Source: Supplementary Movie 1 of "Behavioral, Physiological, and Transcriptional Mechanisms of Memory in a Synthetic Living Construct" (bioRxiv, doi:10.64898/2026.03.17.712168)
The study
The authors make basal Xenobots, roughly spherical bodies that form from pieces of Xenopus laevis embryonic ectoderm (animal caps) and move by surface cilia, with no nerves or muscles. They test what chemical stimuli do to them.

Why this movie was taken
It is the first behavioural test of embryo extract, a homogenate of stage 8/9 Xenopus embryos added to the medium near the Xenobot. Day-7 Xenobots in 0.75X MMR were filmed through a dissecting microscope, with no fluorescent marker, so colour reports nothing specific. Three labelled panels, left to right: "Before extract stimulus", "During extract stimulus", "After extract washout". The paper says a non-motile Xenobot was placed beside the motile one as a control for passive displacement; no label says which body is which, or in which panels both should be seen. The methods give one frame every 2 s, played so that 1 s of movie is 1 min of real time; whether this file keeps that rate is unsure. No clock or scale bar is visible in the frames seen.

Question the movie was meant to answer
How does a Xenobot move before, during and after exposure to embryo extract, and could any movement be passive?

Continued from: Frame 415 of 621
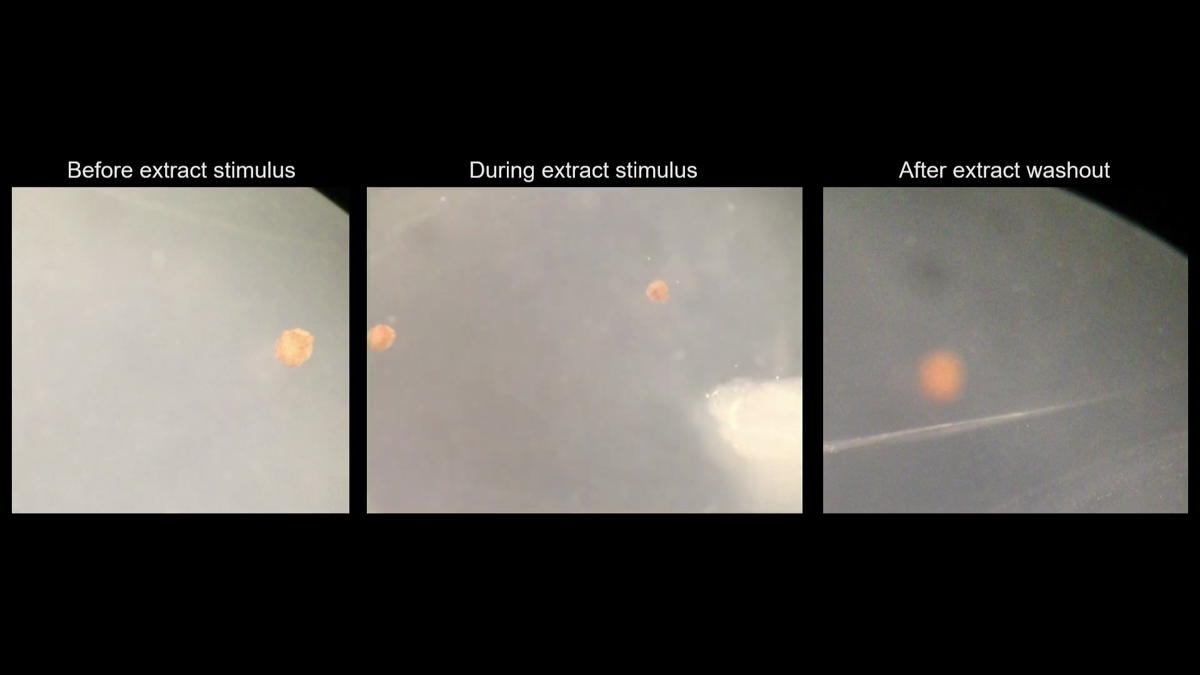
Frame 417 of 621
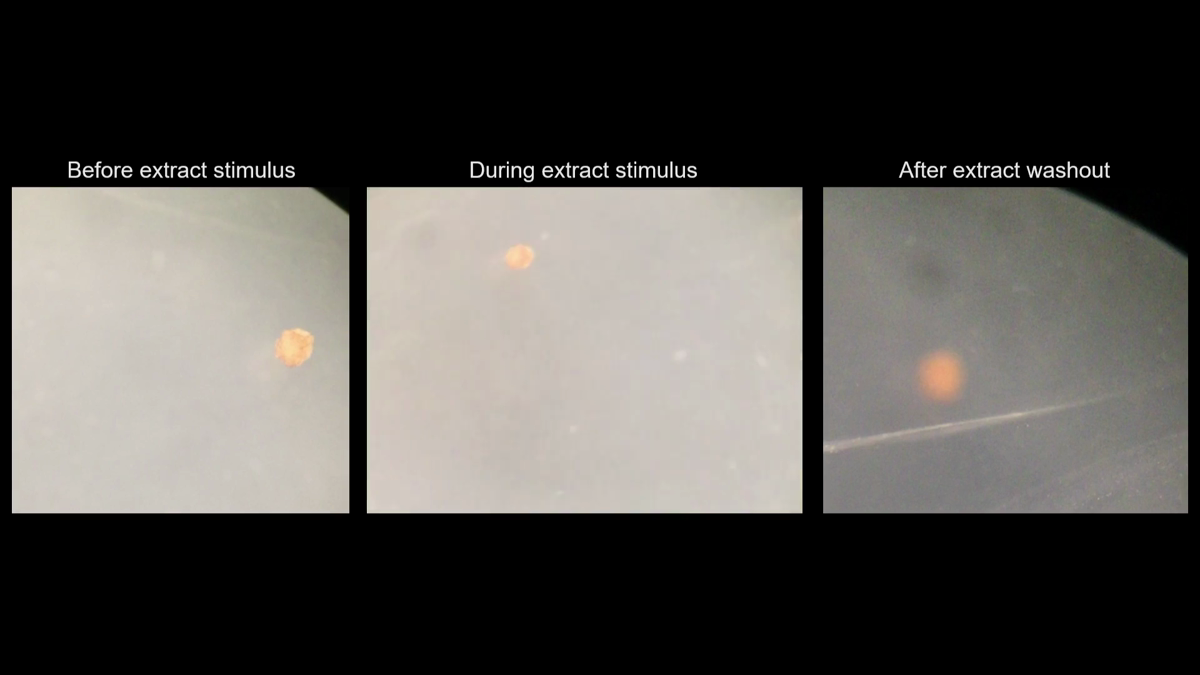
The motile Xenobot has been followed into a new part of the dish, so this abrupt change reflects a repositioned view or a cut rather than a burst of swimming. It was leaving the field when the whole scene changed in one step: most specks, the extract deposit and the second body disappeared together, leaving one intact, faceted body. Two specks that stay exactly in place probably lie on the optics.

The body is almost certainly the motile one, because it is the same size as the motile body and about a quarter wider than the control. Extract that stayed put would also still be in view beside the control, but would lie outside the field around the motile body.

The brighter medium is probably camera exposure rather than extract spreading. Dissolved molecules may still reach the epithelium, but their concentration here is unknown.

Moving the dish could also stir the fluid, and without the control in view drift is harder to exclude. No swimming is measurable yet in the new view, and the other panels are unchanged.

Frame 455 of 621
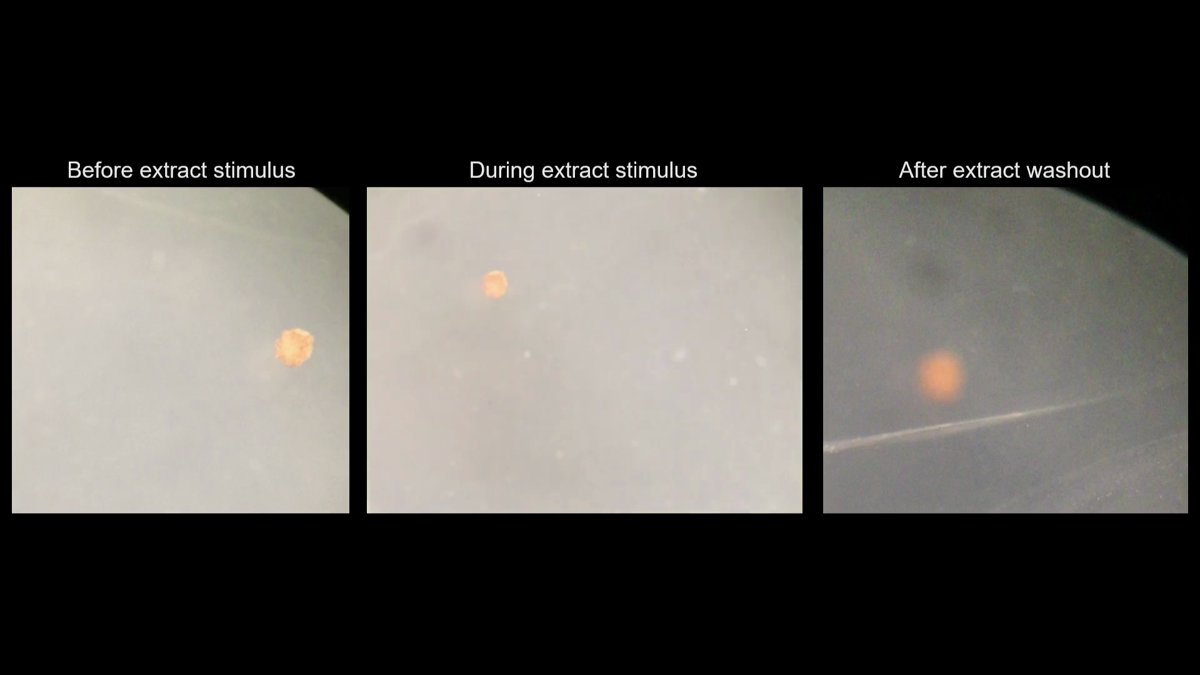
The motile Xenobot keeps swimming in the new view, still fast and now along a wide, gently curving path. It covers more than six body diameters, at close to the pace I noted after delivery and about 1.6 times that before extract, if the frame rate is unchanged. Its heading swings only about 50 degrees counterclockwise, mostly toward the end, whereas its pre-extract loop would have turned it through about 250 degrees over this distance. The turn keeps the direction it had before delivery, so its thrust asymmetry may have been reduced rather than reversed. Stronger, better coordinated ciliary beating could explain this, but the cause remains a guess.

Before this run, the body jumped back about five diameters and new specks came into view, so the dish was probably repositioned again and frame 417 should not be joined to the track. The newly arrived specks then hold still throughout, so the run is real movement across the dish, but with no control in view, drift of the fluid remains possible.

The other two panels are unchanged.

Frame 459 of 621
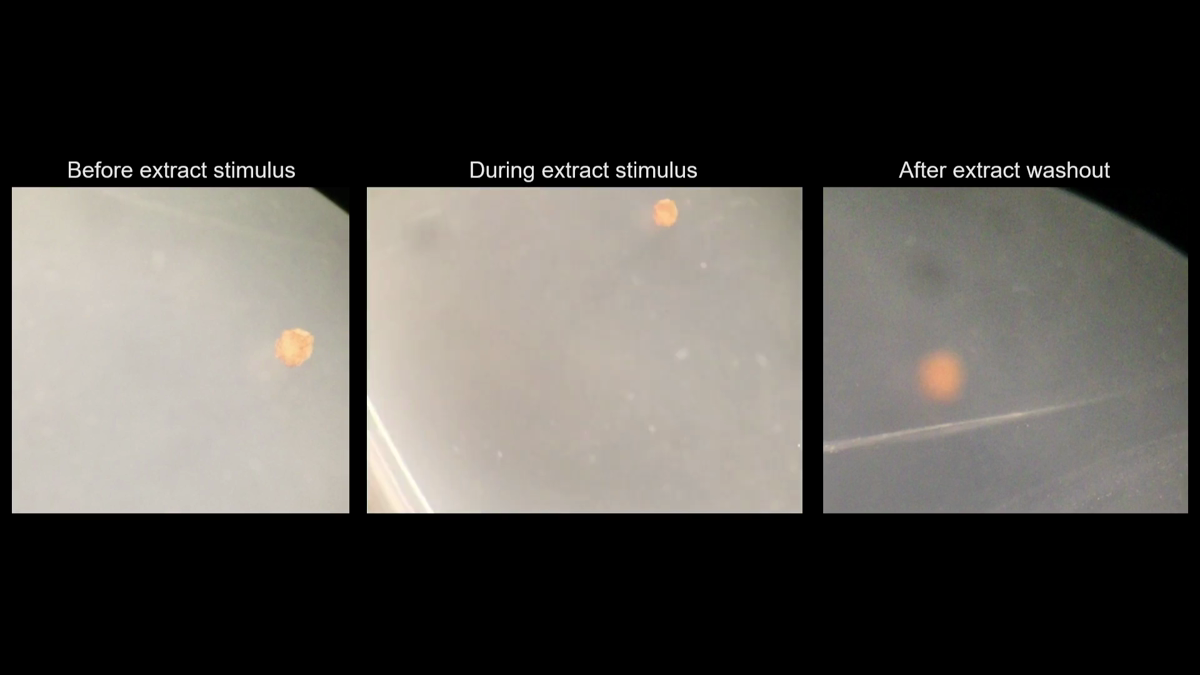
The Xenobot in extract is mostly being carried along with its dish, so its sudden displacement of about seven body diameters is not a burst of ciliary swimming. Specks near it shift almost as far in the same direction, and the dish wall comes into view, as expected if the dish was moved to keep the swimmer in sight. Measured against those specks, the body gains only about three-quarters of a diameter, obliquely toward the newly visible wall. That is close to its recent pace, so its cilia are probably still driving it, though the stretch is too short to judge speed or turning, and handling the dish may stir the fluid.

Some specks stay fixed while the dish moves, so they probably lie on the optics. Others that held still during the run ending at frame 455 now travel with the dish, which confirms that the run was real movement relative to the dish and not a shifting view.

The body remains compact and intact. The other panels are unchanged.

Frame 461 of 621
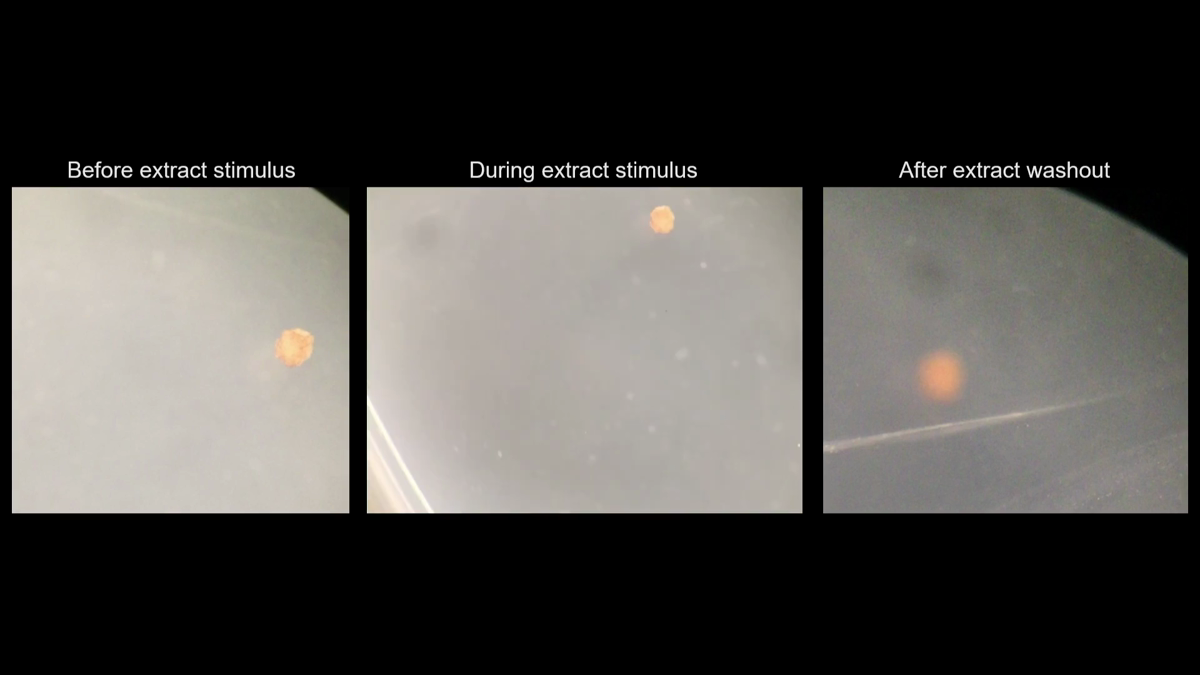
The Xenobot in extract is probably swimming under its own ciliary thrust again. It advances about a third of a body diameter while the dish wall stays fixed. The wall is a firmer reference than the specks, some of which may lie on the optics, so this step is not the dish being moved, unlike most of the jump I noted at frame 459. The pace is roughly three-quarters of the recent post-delivery rate per frame, so handling has not obviously disrupted its cilia, and one step is too short to call the difference slowing.

Its heading is obliquely toward the wall, but two frames are too few to show whether its path is curving or whether extract guides it. Fluid left swirling by the dish movement could also carry it, and no control body is in view to exclude that.

The slight darkening of the medium is probably the camera adjusting exposure, not extract clearing. The body remains compact and faceted, and the other panels are unchanged.

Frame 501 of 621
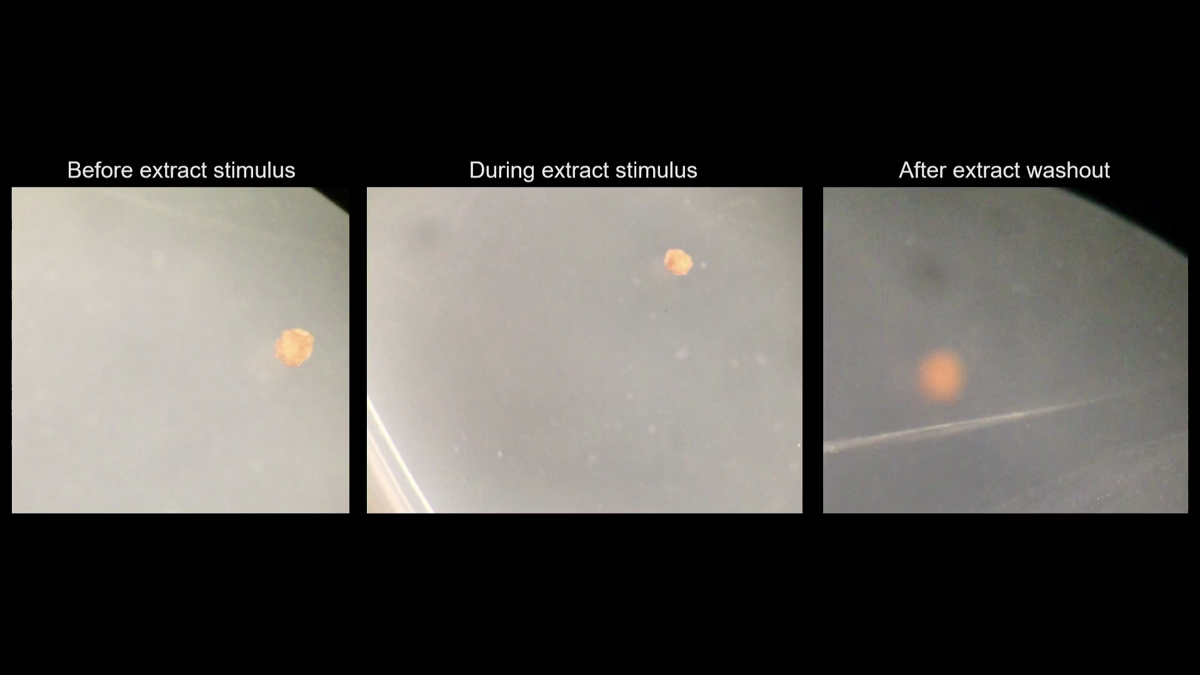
The Xenobot in extract swims a little farther, slowing and turning more tightly, and its record then probably ends. It covers nearly two body diameters. Pace falls by about a third from the recent post-delivery rate, while its heading swings about 60 degrees counterclockwise, from obliquely toward the wall, through parallel to it, to pointing slightly away. Wall and specks stay put, so the dish was not moved.

Its turning direction is unchanged since before delivery, but the curve is now at least as tight as the pre-extract loops. The straighter, faster swimming I noted at frames 415 and 455 was therefore not a lasting state. A persistent thrust imbalance could be reasserting itself as any stimulation fades, though floor contact or residual flow could also act.

The body then stays motionless with every facet identical. As with the pre-extract clip, a held final image fits better than ciliary arrest. The washout body has not moved, so recovery remains untested.

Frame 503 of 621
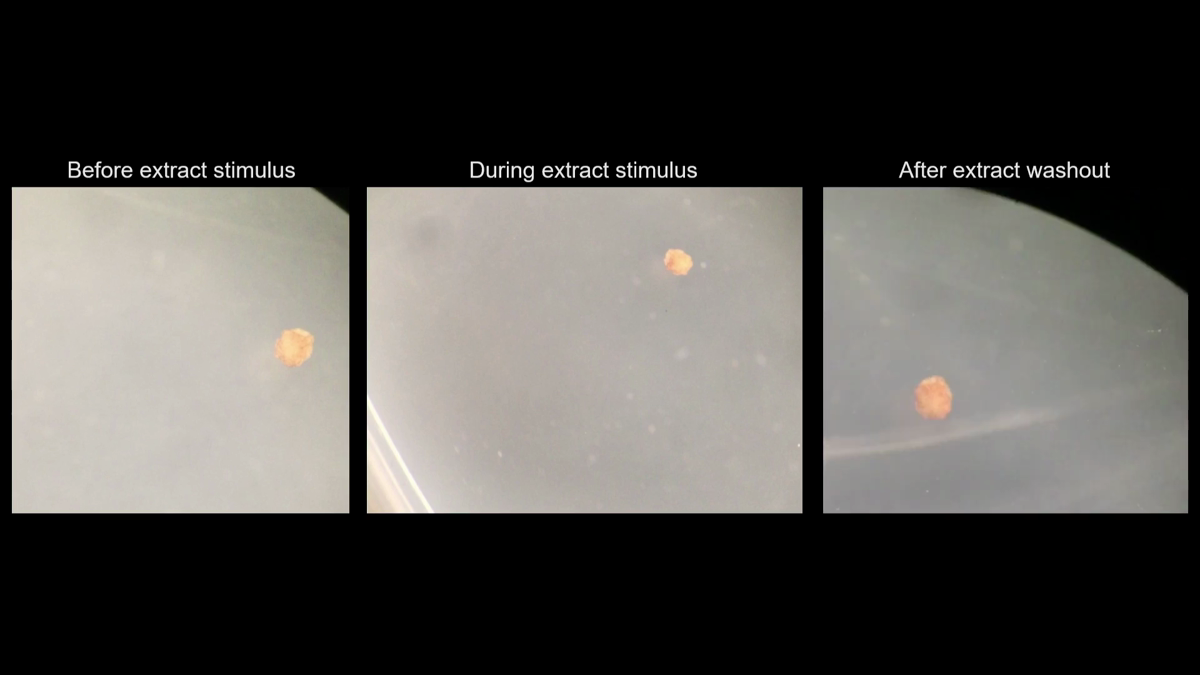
The Xenobot after washout can now be assessed because its recording has probably begun: the body comes into sharp focus after a long unchanged stretch. It is compact, with a faceted, unbroken outline, so if this is the same individual, its epithelium came through extract exposure and washing without gross damage. Its earlier stillness was therefore a held image and says nothing about ciliary arrest.

The body shifts by a little over half its diameter, but the dark curved border moves a similar amount in roughly the same direction as focus changes. That makes a shift of the view more likely than swimming. This border may be the edge of the microscope's field rather than the dish wall.

No control body is visible here, so any later movement will lack a drift comparison. The extract body stays frozen as the washout clip starts, consistent with its clip having ended.

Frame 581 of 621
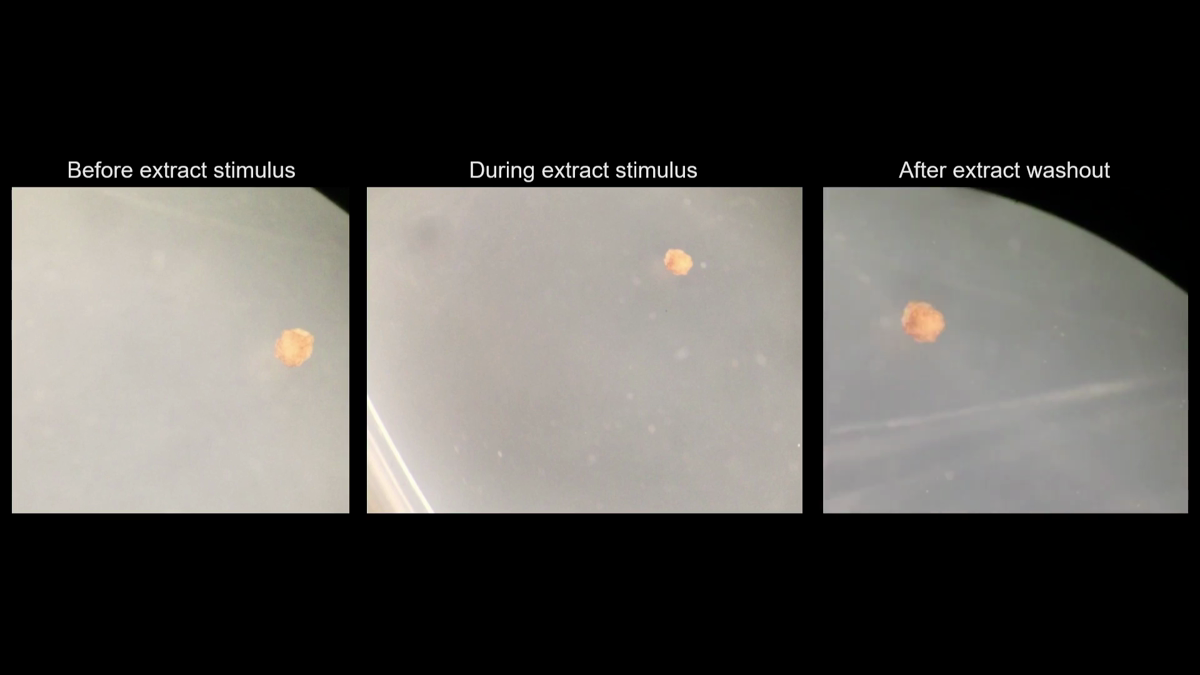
The Xenobot swims vigorously after washout, so exposure and washing have not lastingly stopped its ciliary propulsion. It travels about 13 body diameters and turns counterclockwise through a little more than a full circle, without stopping or reversing. The path does not close: after one full turn the body lies nearly three diameters from where it started. A background streak shifts by only about half a diameter, so dish movement explains little of this path.

The loop is four to five diameters wide, against three to four before extract. The pace is roughly 1.4 times that baseline but below the fastest post-delivery run, if frame rates match. Circling has returned, as a reversible loosening of the turn by extract would predict, but tight turning had already resumed in that clip. Counterclockwise turning was also present before delivery there, so extract need not explain its direction.

The body is fastest on the outward side and into the far arc, then slows as its turn tightens sharply. That speed cycle and the open loop resemble the first clip, so a drift or uneven thrust is probably added to the turn here too. Its facets change throughout, consistent with rotation exposing different ciliated surfaces. Residual stimulation, altered floor contact or wash flow could each raise the pace, and no control is visible to exclude drift.

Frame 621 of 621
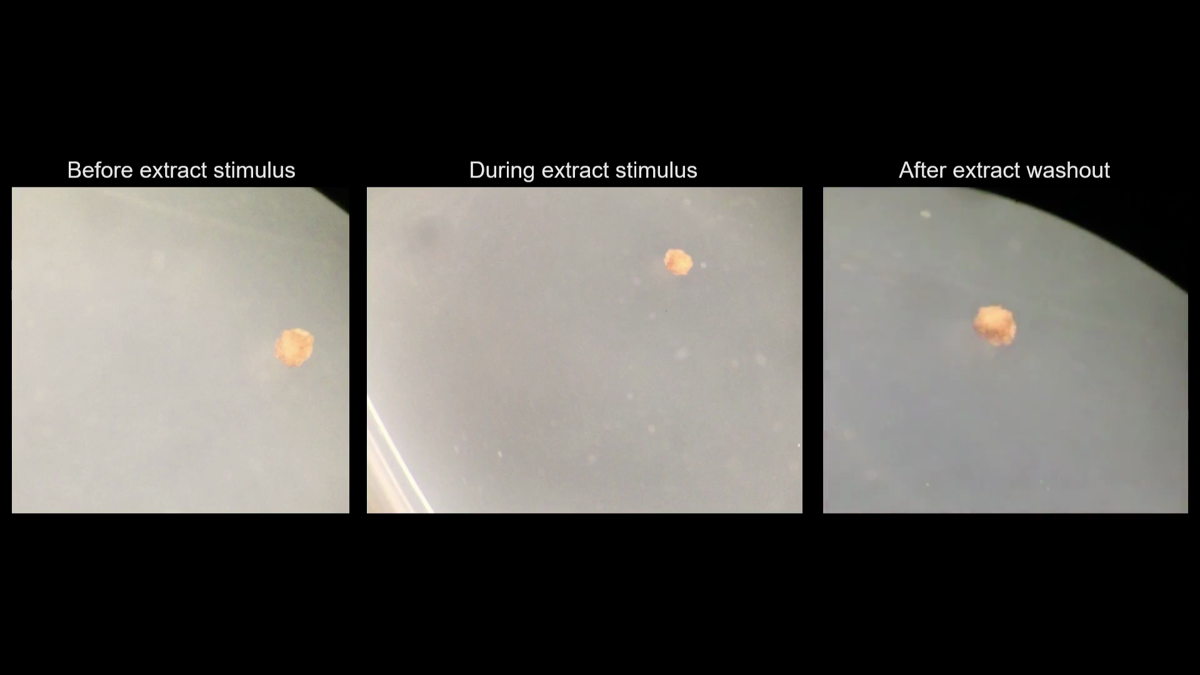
The Xenobot after washout keeps swimming on its counterclockwise curve, so its ciliary thrust and turning bias persist to the end. It travels about five body diameters while its heading swings about 130 degrees, at roughly 1.5 times the pre-extract pace per frame and on a four-diameter curve similar to the previous loop. The sharp tightening I noted at frame 581 was therefore brief.

Its backward jump of about three diameters is almost certainly the dish being moved as the body reached the edge of view, since the background streak vanishes at the same time. The dark border stays fixed through the move, so it is the optical field edge and not the dish wall. The body then advances another diameter along the heading such a curve would have given it.

Swimming thus survives exposure and washing, and the pace has not returned to that of the first clip, if frame rates match. Lasting stimulation is possible, but handling or residual flow remain alternatives, and only the extract clip offered a control.

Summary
A Xenobot is a healed ball of frog epidermis that swims by the summed beating of its surface cilia, so uneven thrust bends its path. The clips play in turn, with held images between them.

Before extract (moving about frames 9–307), the Xenobot swam nearly four clockwise loops of about 75 frames each (about 2.5 min if frames are 2 s apart). The loops widened from about three to nearly four body diameters, and each was displaced a little over one diameter the same way.

In the extract clip (moving about 327–475), the motile body already swam at a similar pace, curving counterclockwise, before a pale mass, probably extract, appeared at frame 359. By 415 it had covered 11 to 12 diameters at nearly twice its earlier pace, on a straightening path, while its smaller neighbour barely moved. The dish was repositioned (417–459) as the fast, gently curved run continued; the body then slowed and turned tightly before its image froze at about 475.

After washout (503–619), it swam counterclockwise loops four to five diameters wide, at about 1.4–1.5 times the first clip's pace. Bodies stayed compact and unbroken throughout.

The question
The movie answers partly. The Xenobot circles before extract, swims faster and straighter soon after delivery, then slows and turns tightly, and circles widely and briskly after washout. Extract therefore did not stop swimming. Whether it caused the changes is unclear: there is one run per condition, a cut surrounds delivery, frame rates may differ, loops were already widening before extract, and this movie shows no sham addition.

Passive transport does not explain the run after delivery. Visible wisps of extract near the control first streamed opposite to the swimmer and had almost stopped by about frame 375, yet the swimmer then reached its fastest pace. The control moved only about half its own diameter, but it stayed put even while nearby fluid moved, so it may be partly stuck. Outside frames 331–415 no control is visible. Before extract, the steady displacement of the loops and a speed cycle tied to heading are consistent with a weak drift, about a fifth of the swimming pace, added to active turning.

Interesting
First, turning direction differs between clips: clockwise before, counterclockwise during and after, with the change already present before the extract appeared. The body may have flipped onto its other side, be a different individual, or be seen in a mirrored view. I am confident of the reversal, not its cause. Mark one flank, flip bodies deliberately, and map their multiciliated cells.

Second, the path straightened as pace rose after delivery, then tightened as pace fell. Extract might briefly strengthen or re-coordinate ciliary beating across the surface. My confidence is low to moderate, since handling could do the same. In the same paper's Movie 2, where food dye is added before extract, a Xenobot kept making tight loops after both additions, its circuits shortening gradually from about 20 to about 13 frames, and its drift along the dish had begun before either. So quickening recurs there but full straightening does not. Film beating and surface flow at high speed in many bodies, comparing local delivery of extract with medium alone.

Third, pace after washout stayed above the first clip's. This could be lasting stimulation, residual extract or wash flow. My confidence is low, as frame rates may differ and one baseline clip cannot show normal variation. Follow marked individuals for hours after real and sham washes, with timestamps, tracer beads and a free non-motile control.

